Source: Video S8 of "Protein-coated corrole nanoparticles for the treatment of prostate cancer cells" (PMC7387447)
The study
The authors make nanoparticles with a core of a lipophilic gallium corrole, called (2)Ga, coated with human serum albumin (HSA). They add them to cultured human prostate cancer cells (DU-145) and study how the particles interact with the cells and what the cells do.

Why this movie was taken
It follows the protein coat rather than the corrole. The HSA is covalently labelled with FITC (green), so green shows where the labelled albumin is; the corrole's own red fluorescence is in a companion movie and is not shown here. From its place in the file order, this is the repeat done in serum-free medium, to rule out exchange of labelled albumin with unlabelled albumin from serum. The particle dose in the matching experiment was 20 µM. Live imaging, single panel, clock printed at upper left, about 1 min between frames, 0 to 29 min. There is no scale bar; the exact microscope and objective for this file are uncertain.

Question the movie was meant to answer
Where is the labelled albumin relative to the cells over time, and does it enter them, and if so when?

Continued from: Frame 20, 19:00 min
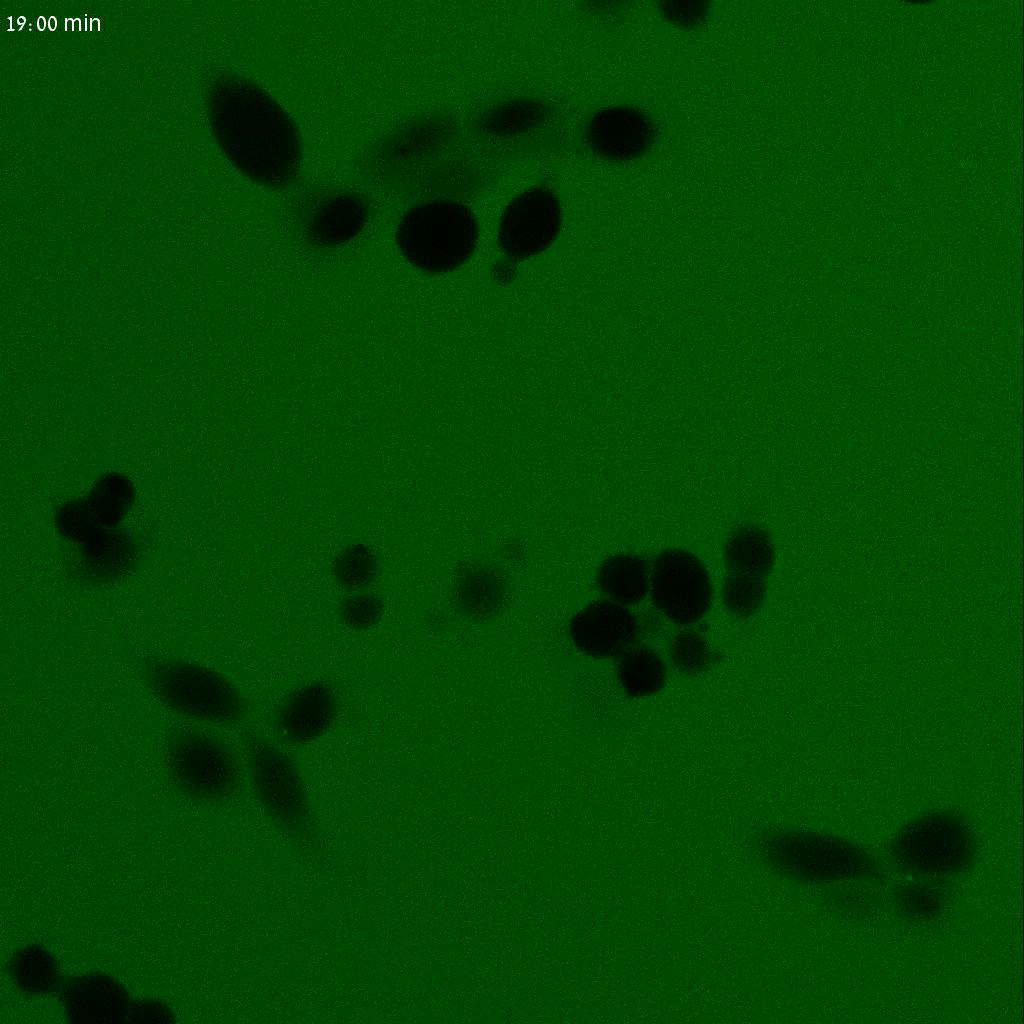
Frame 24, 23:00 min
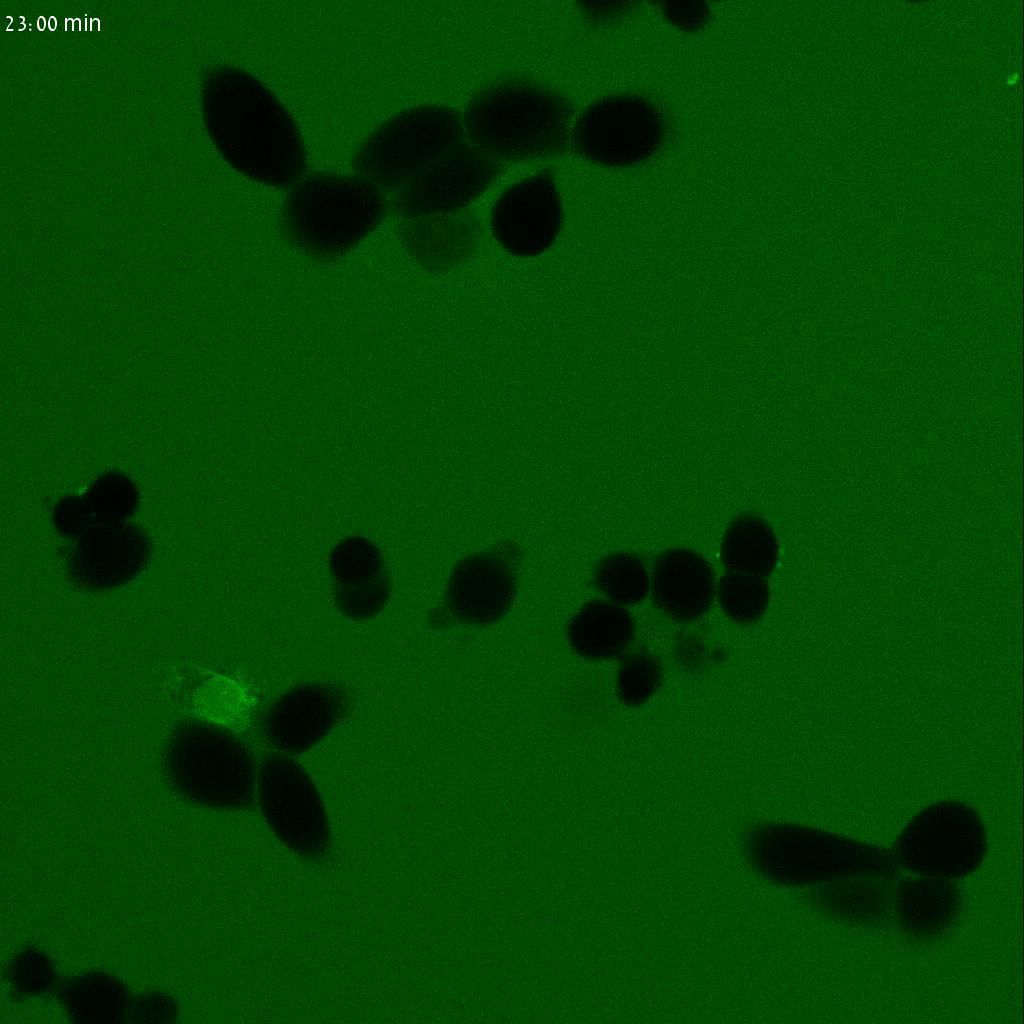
One attached cell loses its barrier to albumin within about two minutes, the first clear entry in this movie. The upper flat cell of the lower-left group is at 17% of the medium signal at twenty minutes, 61% at twenty-one, with bright mesh-like signal at the end facing its neighbours, level with the medium at twenty-two and well above it at twenty-three. By then a round region outshines the medium; it coincides with the corrole-poor hole of this cell in the companion movie, so it is very probably the nucleus. Endocytosis would give separate spots, so rupture or large holes in the membrane are more likely. Signal above the medium suggests that albumin binds exposed proteins, or that its FITC becomes less quenched. Nuclear filling would imply a compromised nuclear barrier too.

The tallest cell of the upper group goes from 4% to 60% of the medium in the last minute while its neighbours darken, so it has probably leaked too. The budding clump member fades to a mottled remnant.

Most other cells still exclude albumin. The spindle's rounded body merges into the cell by about twenty-two minutes, and the cell rounds further. Broader profiles elsewhere fit a sinking section, swelling or both. Specks on several dark cells remain at their edges.

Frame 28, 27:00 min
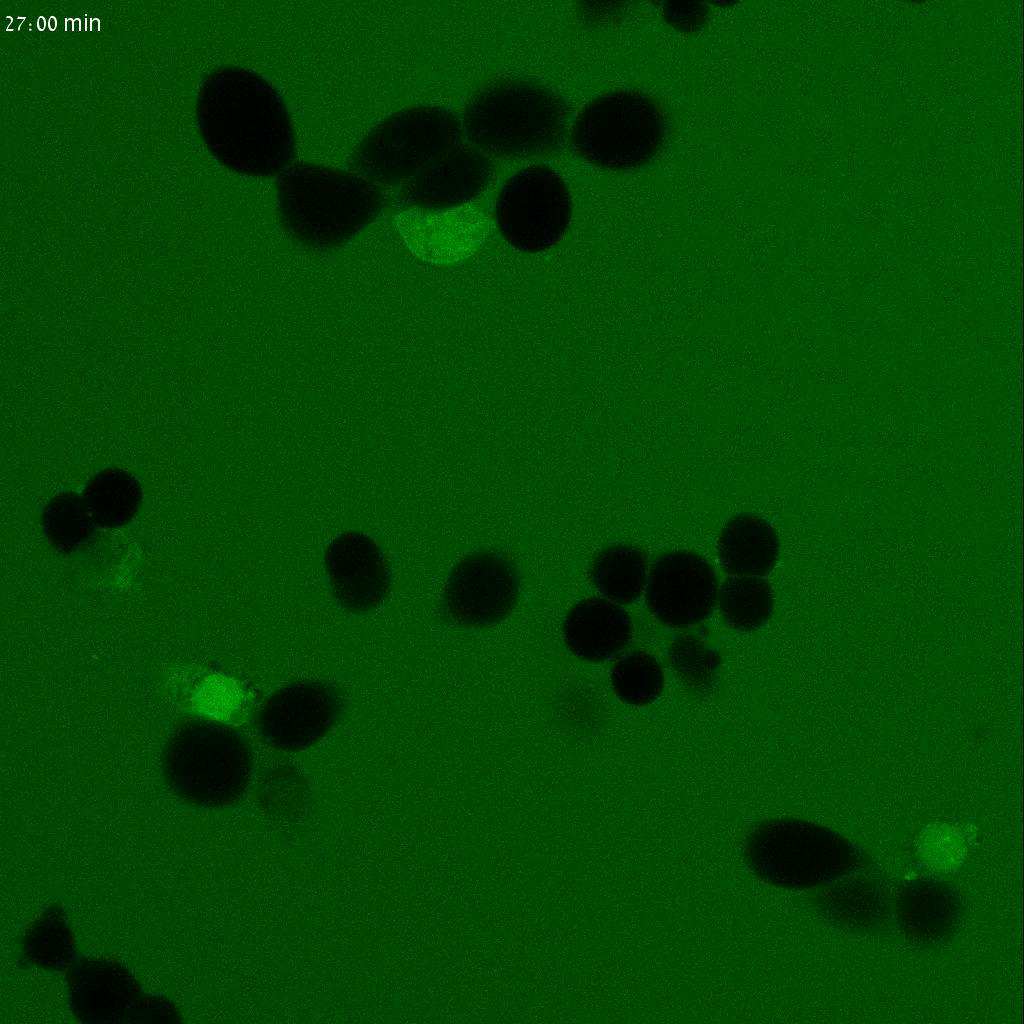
Albumin entry now spreads to separate cells across the field, following much the same sequence as in the first leaking cell. The large round cell of the lower-right group goes from about 8% of the medium signal at twenty-three minutes to 44% at twenty-four and 85% at twenty-five; by twenty-seven a round, probably nuclear, region stands at about 1.6 times the medium. The tallest upper cell passes the medium by twenty-four minutes and keeps brightening, confirming its leak. Cytoplasm probably equilibrates through a failed membrane first, then albumin binds exposed nuclear or other proteins, although dequenching remains possible.

In the left-hand trio, the largest cell pales sharply from twenty-five minutes and gains mesh-like signal, so it has probably leaked too. The lower elongated cell of the first leaker's group fades from twenty-five minutes to about three-quarters of the medium, without exceeding it, so leakage there is less certain.

Neighbours touching these cells still exclude albumin. Several become rounder, and the spindle cell's section keeps growing even when the optical section swings upward at twenty-five minutes, so real rounding or swelling is under way. The cause of rupture is unknown; corrole toxicity or illumination could contribute. The budding clump member darkens again from twenty-four minutes, so it has not filled with albumin.

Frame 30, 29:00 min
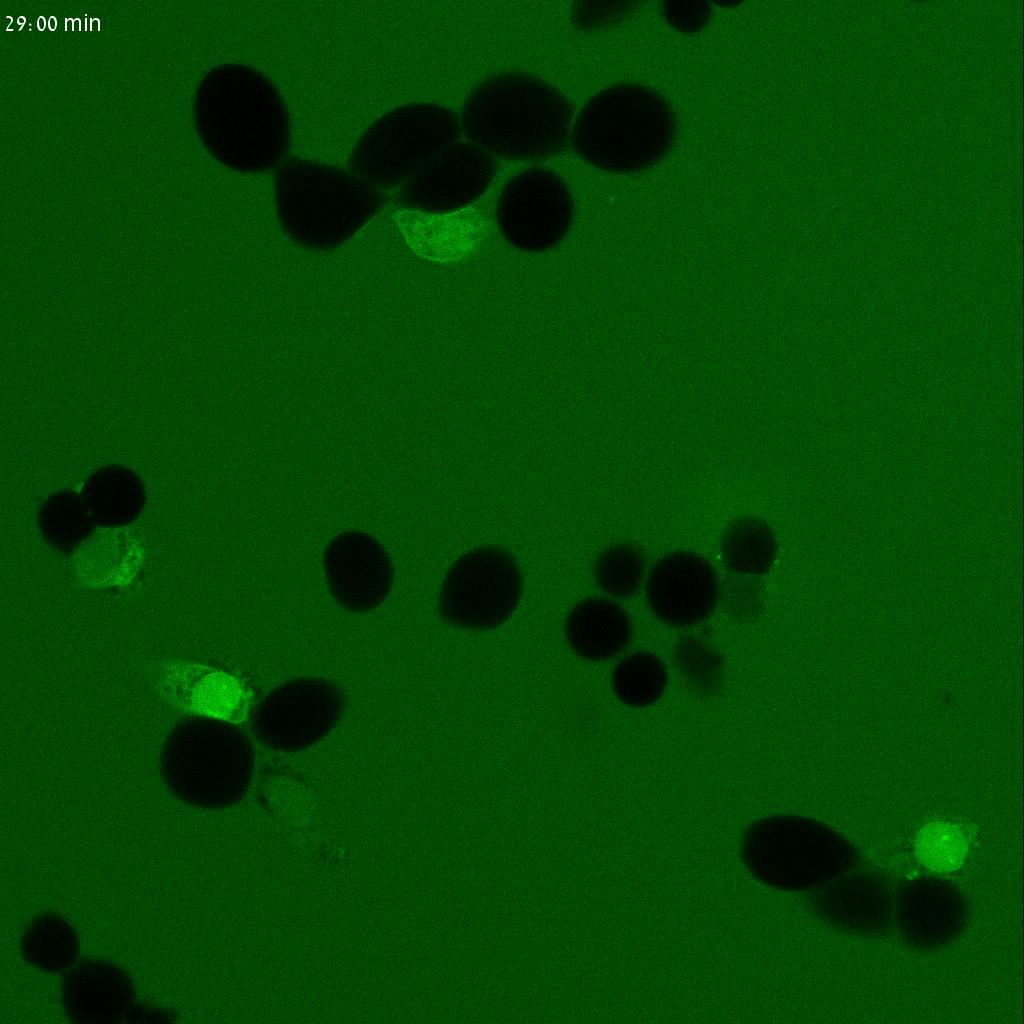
Another attached cell is now confirmed leaky, and albumin keeps accumulating in those already open. The lower elongated cell of the first leaker's group, which I left uncertain, now has a round region about 1.1 times the medium that matches its corrole-poor nucleus in the companion movie, beside small dark bodies that may be sealed organelles or vesicles. In the left-hand trio's leaker a similar round region rises above the medium, but the brightest albumin lies beside it, in the corrole-rich cytoplasm, so the nucleus is not always the main sink. In the first and lower-right leakers, the nuclear signal passes twice the medium, as expected if albumin binds exposed proteins; brighter points in the lower-right nucleus could be nucleoli.

Beside the clump, the lower cell of the upright pair goes from about 14% to 70% of the medium in the last minute, and its partner pales to about 25%. Sudden leakage is likely in the first, because the attached cells elsewhere stay dark or darken further; the second is uncertain.

Intact-looking neighbours still exclude albumin and show no clear internal spots. Visible entry over 29 minutes therefore follows membrane failure rather than detectable endocytosis; its cause remains unresolved.

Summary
DU-145 cells sit in medium containing FITC-labelled albumin, free or on nanoparticles, and an intact plasma membrane keeps this large protein out. From 0 to about 20 min the cells stay dark against the labelled medium. The near doubling of signal at 3 min is probably a detector change, so it is not a biological step. Detached, rounded cells drift in at 5–7 min and also exclude albumin. The optical section swings up and down several times, so attached cells pale and darken together without leaking. From about 14 min one cell pulls in its process, others bud, and many become broader and rounder.

Between 20 and 23 min one attached cell loses its barrier, and the tallest upper cell follows. At least three more attached cells leak by 29 min, and another probably does in the last minute. Interiors reach the level of the medium within about two to five minutes, then nuclear and mesh-like cytoplasmic regions exceed it. This fits membrane rupture followed by albumin binding to exposed proteins, although FITC dequenching is possible. Most neighbours still exclude albumin at 29 min.

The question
Labelled albumin remains outside the cells for the first 20 min (frames at 0, 3 and 11 min), and visible entry begins at about 21 min in a minority of cells (23 and 29 min). The diffuse and nuclear filling indicates failed membranes rather than ordinary endocytosis. Specks at the edges of dark cells suggest a little surface attachment.

The companion corrole movie of the same field makes the contrast strong. Corrole already outlines some cells in the first frames and spreads through their cytoplasm within about five minutes, while the same cells stay dark for albumin with no albumin rim. Cargo thus enters without a detectable share of the coat, perhaps by lipophilic corrole passing from particle to membrane. Earlier work on the same kind of particle found (2)Ga mainly in endoplasmic reticulum and lysosomes of DU-145 cells and favoured endocytosis [PMC6381154].

The movie cannot exclude weak endocytosis, because bright medium, acid-dimmed FITC and focus drift could hide it. It also cannot show whether the albumin was still on particles or why membranes failed. Serum-free medium makes exchange with serum albumin an unlikely explanation for the dark cells.

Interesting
First, leaky cells concentrate albumin above the level of the medium, to more than twice it in two nuclei, identified by the corrole-poor holes of the companion movie. In one cell the cytoplasm is brightest instead. Exposed proteins may bind albumin, or FITC may become less quenched. Medium-derived albumin accumulates on necrotic monocytes, though not in several other necrotic cell lines [PMC3608663]. Photobleaching recovery, fluorescence lifetime and a size-matched FITC-dextran would help.

Second, touching cells fail at different times, and the cells with the brightest corrole do not fail first: at 15–20 min the later leakers have, if anything, less corrole signal than cells that stay closed. Section depth affects that comparison, but a simple threshold in corrole load is not supported. Cell-specific light damage, adhesion state or repair capacity remain possible. Imaging corrole and propidium iodide together in z-stacks, with HSA-only, no-particle and reduced-light controls, would test it.

Third, many cells become rounder before or without leaking, while the first leaker was still fairly flat. The spindle cell's section nearly doubles between 13 and 29 min and keeps growing when focus swings the other way, so the change is not only focus. Swelling precedes blebbing and membrane rupture in oncotic death [PMC3513597], but cells that retract and round up would also show broader sections. Z-stacks with a membrane dye, plus actomyosin inhibition or osmotic protection, could separate contraction from swelling.

